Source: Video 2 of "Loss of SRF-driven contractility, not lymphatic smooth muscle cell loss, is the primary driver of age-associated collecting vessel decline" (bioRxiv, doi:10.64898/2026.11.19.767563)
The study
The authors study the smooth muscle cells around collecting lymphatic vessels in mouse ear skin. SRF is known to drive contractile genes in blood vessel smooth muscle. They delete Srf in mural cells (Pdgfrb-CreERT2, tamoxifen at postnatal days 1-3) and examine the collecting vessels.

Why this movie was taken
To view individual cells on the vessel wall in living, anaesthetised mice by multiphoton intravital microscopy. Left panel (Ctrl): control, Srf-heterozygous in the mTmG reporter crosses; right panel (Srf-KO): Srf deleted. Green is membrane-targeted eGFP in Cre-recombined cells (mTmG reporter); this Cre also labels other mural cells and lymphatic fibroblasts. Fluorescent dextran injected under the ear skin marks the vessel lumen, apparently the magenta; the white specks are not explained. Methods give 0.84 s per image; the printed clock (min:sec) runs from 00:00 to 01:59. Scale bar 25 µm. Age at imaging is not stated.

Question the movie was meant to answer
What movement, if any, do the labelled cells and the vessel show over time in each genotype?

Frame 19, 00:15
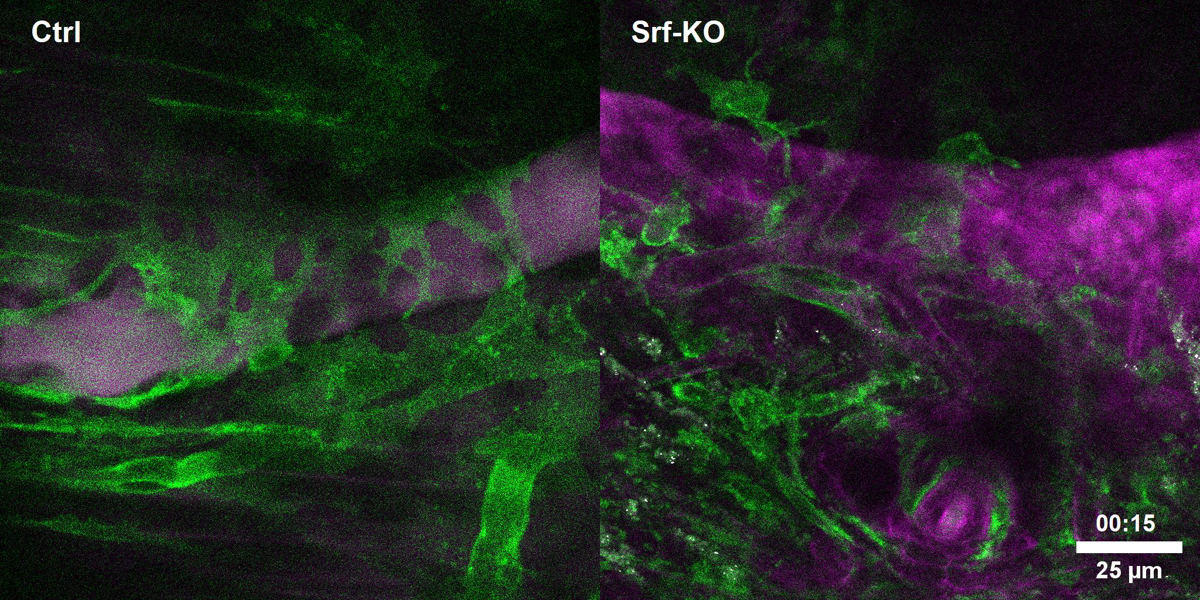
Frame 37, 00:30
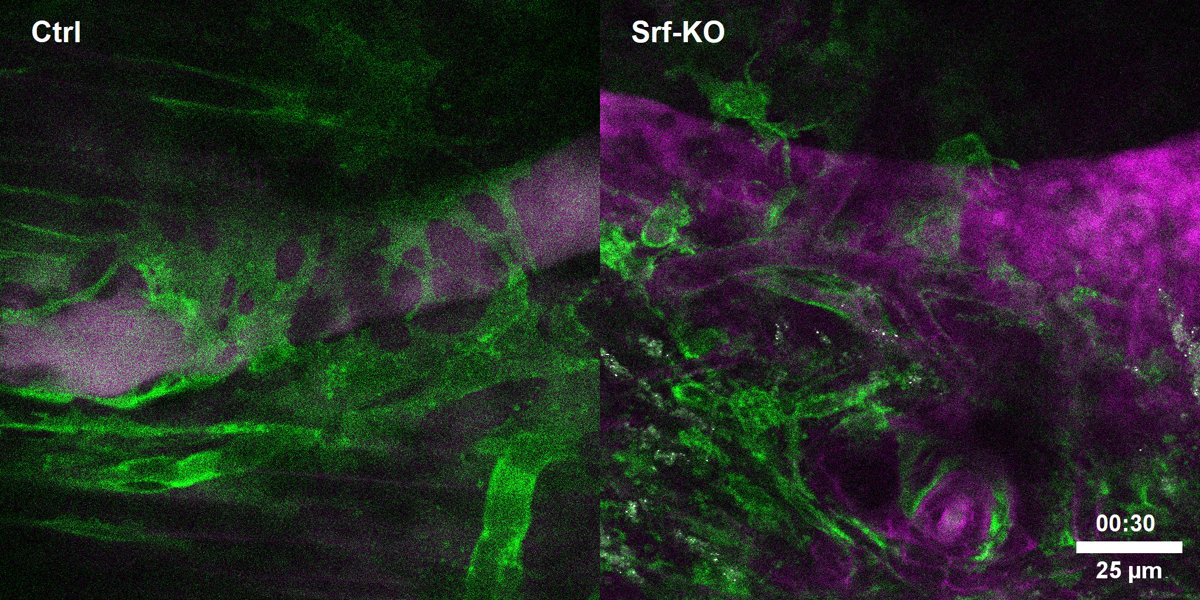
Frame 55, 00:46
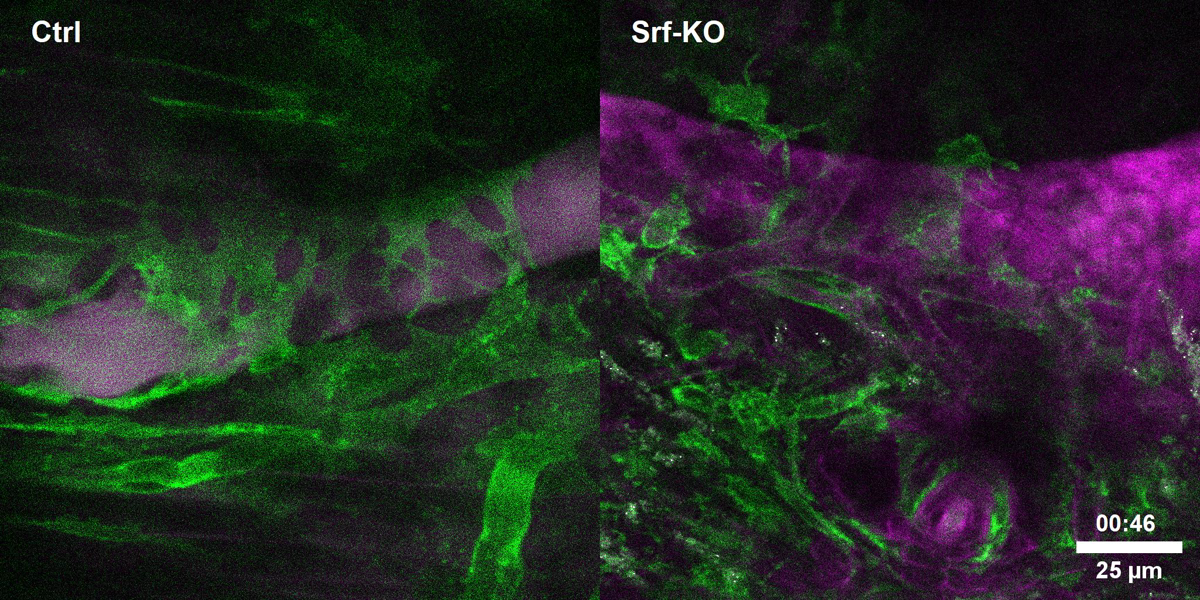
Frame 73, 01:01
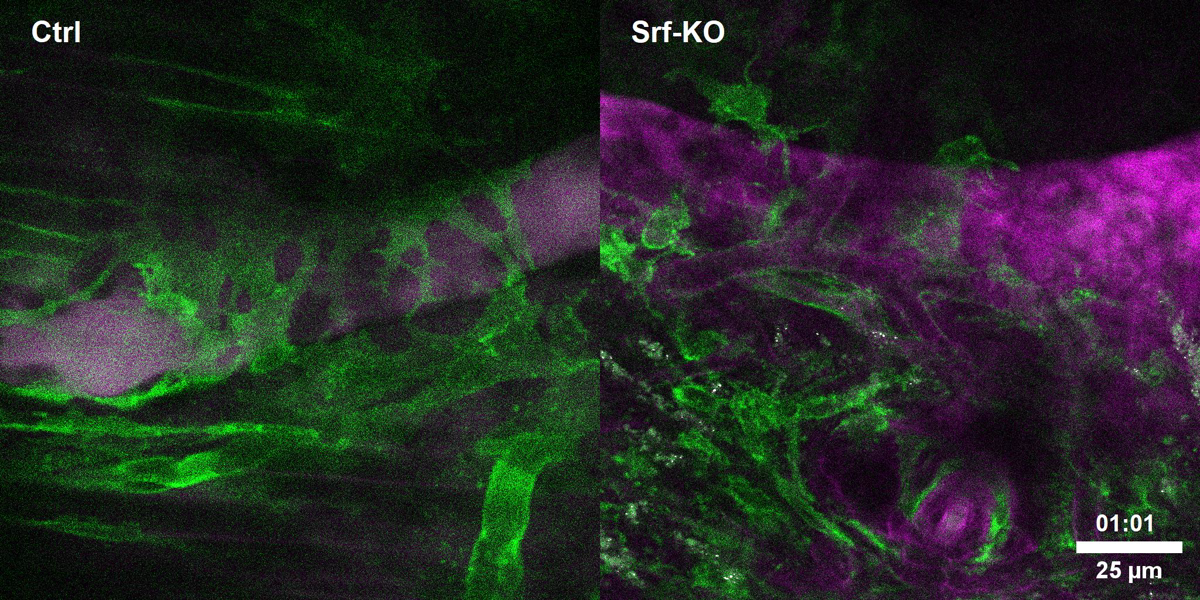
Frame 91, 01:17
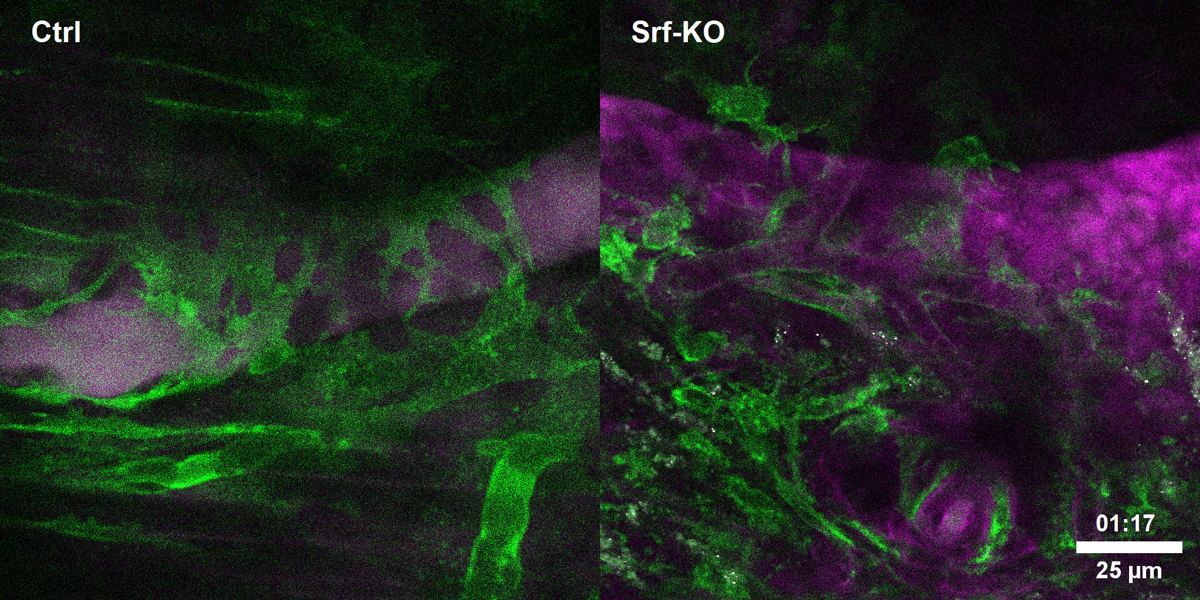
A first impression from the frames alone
One short piece of control wall repeatedly starts or dominates local contractions, like a fixed hot spot. The notes place the bulge-margin events at about 00:17, 01:04, 01:27 and 01:41 at or toward the same junction, and the lumen also narrows more on that side at 01:55 to 01:58. The process in the narrower stretch tugs at about 00:11, 00:47, 01:07 and 01:38, and precedes a bulge event by about 3 to 7 s in three of four cases. Recurrence at one place suggests a cell or small group with a low threshold, possibly a pacemaker site, or a compliant place in the wall where ordinary force shows most. Lymphatic muscle is known to be the pacemaker in mouse collectors, but single recurrent sites on this scale in skin are not explained by the background.

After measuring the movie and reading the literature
Lymph vessel neck twitches most, in varying patterns
In one living mouse ear vessel, the muscle where a bulge meets a narrower part moves more often than the rest of the wall, but in at least four different patterns, while other patches sometimes move alone, so the spot is an active region and is not shown to be a single starter cell.

Lymphatic collecting vessels pump because the muscle around them contracts. The first reader proposed that one short piece of the control vessel, where a bulge meets a narrower stretch, is a fixed hot spot, perhaps a pacemaker.

Two tests that this needs failed or could not be run. The nearby process does not lead the bulge above chance (3 of 4 pulls, P = 0.29). The order of onset is unresolved: in the large contraction near frame 61 the neck reaches 30% of its rise three frames after the bulge floor, yet the automatically found cluster begins centred on the neck. Calcium was not imaged, and published conduction is far too fast for these frames.

What is seen is a region of frequent movement. Local pulls are clear in the control and absent from the Srf-deleted panel under the same test, although that panel shakes more as a whole. Of 19 movement clusters found automatically, 10 begin in the neck and 13 involve it, while it holds 18% of the vessel points. Dominance is therefore confirmed over about 19 by 31 µm. By size alone, only six of nine windows that I chose exceed quiet periods.

The movement is not one unit repeating. Each event's pattern agrees with itself when frames are split in two (0.55-0.99), but events differ: three share one pattern, two share another, one matches nothing and one is only weakly related. Some differences may be recoil. In two windows the left margin or a far-right ring moves while the neck is quiet. I infer several neighbouring cells or groups contracting partly out of step in a muscle-rich neck. Cell borders, active force, stiffness and depth are untested, so a soft wall, an oblique optical section or a true initiating cell remain possible. This is one Srf-heterozygous vessel over two minutes.

Video 1 helps little. Its control neck narrows by the larger fraction in 13 of 13 beats, but the absolute narrowing equals that of the wider bulge, and both start within about a frame; the knockout is still.

The source paper already reports localized movements of individual muscle cells in this movie. None of its five figures, nor the supplement, maps sites or timing. Uneven local calcium between muscle cells is known ex vivo in the nearest paper, PMC12425481, and recurrent initiation sites are known in popliteal vessels. What is left is a small in vivo skin example of several motion patterns within one neck, worth fast calcium imaging in more vessels.

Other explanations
1. Low-threshold cell or pacemaker at the neck (about 15%). For: 10 of 19 clusters begin there against 18% of points; E1, E4 and E6 share a pull; the E4 cluster begins centred there. Against: at 30% of rise the neck is 3 frames later than the floor in E4 and not first in E6 or E9; four patterns rather than one; other places move without it. Not excludable: published conduction is about 10 mm/s, far too fast for 0.855 s frames.
2. Compliant wall, or oblique optical section, showing ordinary force most (about 20%). For: the neck moves most in E4, E6 and E9. Against: small events differ in pattern and other places move with the neck quiet, so force is not uniform. No stiffness measure or z-stack exists.
3. Drift, breathing or tracking noise (under 5%). Against: Srf-KO control and split-half agreement. The smallest events remain weak by size.
4. Slow wave from ring (frame 52) to process (55) to bulge (about 60). Seen in 1 of 4 process pulls only; lag not above chance. Under 5% as a general rule.

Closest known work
Nearest: PMC12425481 (opened, passages). Isolated mouse collectors; near-synchronous global calcium flashes plus localized, non-synchronous transients, frequent in some muscle cells and rare in others. Same: uneven local activity between cells. Differs: calcium, ex vivo, no movement of single patches in skin.
PMC7600536 (opened, passages): control popliteal vessels have at most two initiation sites, usually one dominant, mapped to about 60 µm; Cx45-deficient vessels have many alternating sites that fail to entrain the segment; valve edges proposed as favoured sites. Same: recurrent sites and local contractions that do not spread. Differs: scale, popliteal.
PMC12148206 (opened, passages): waves at about 10 mm/s, mostly starting near vessel ends, ex vivo.
PMC12283070: seen in search only.
Left as new: several motion patterns within one neck of about 19 x 31 µm in living ear skin, one vessel.

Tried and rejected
Raw frame differences: dominated by noise. Lumen points gave noisy arrows and were masked; the first left-margin value included them and was redone. My first count, 8 of 9 windows above 1 px, is withdrawn: the neck exceeds 1 px in 41% of all 5-frame windows, and I had chosen the windows partly from neck motion. Onsets from drift-filtered traces were distorted at the movie end. Process similarity rests on 3 points and a null containing the pulls (95th percentile 0.84). Video 1 y510-550 (13 px wide) not relied on. No valve or branch was identifiable in the dextran average; not excluded.

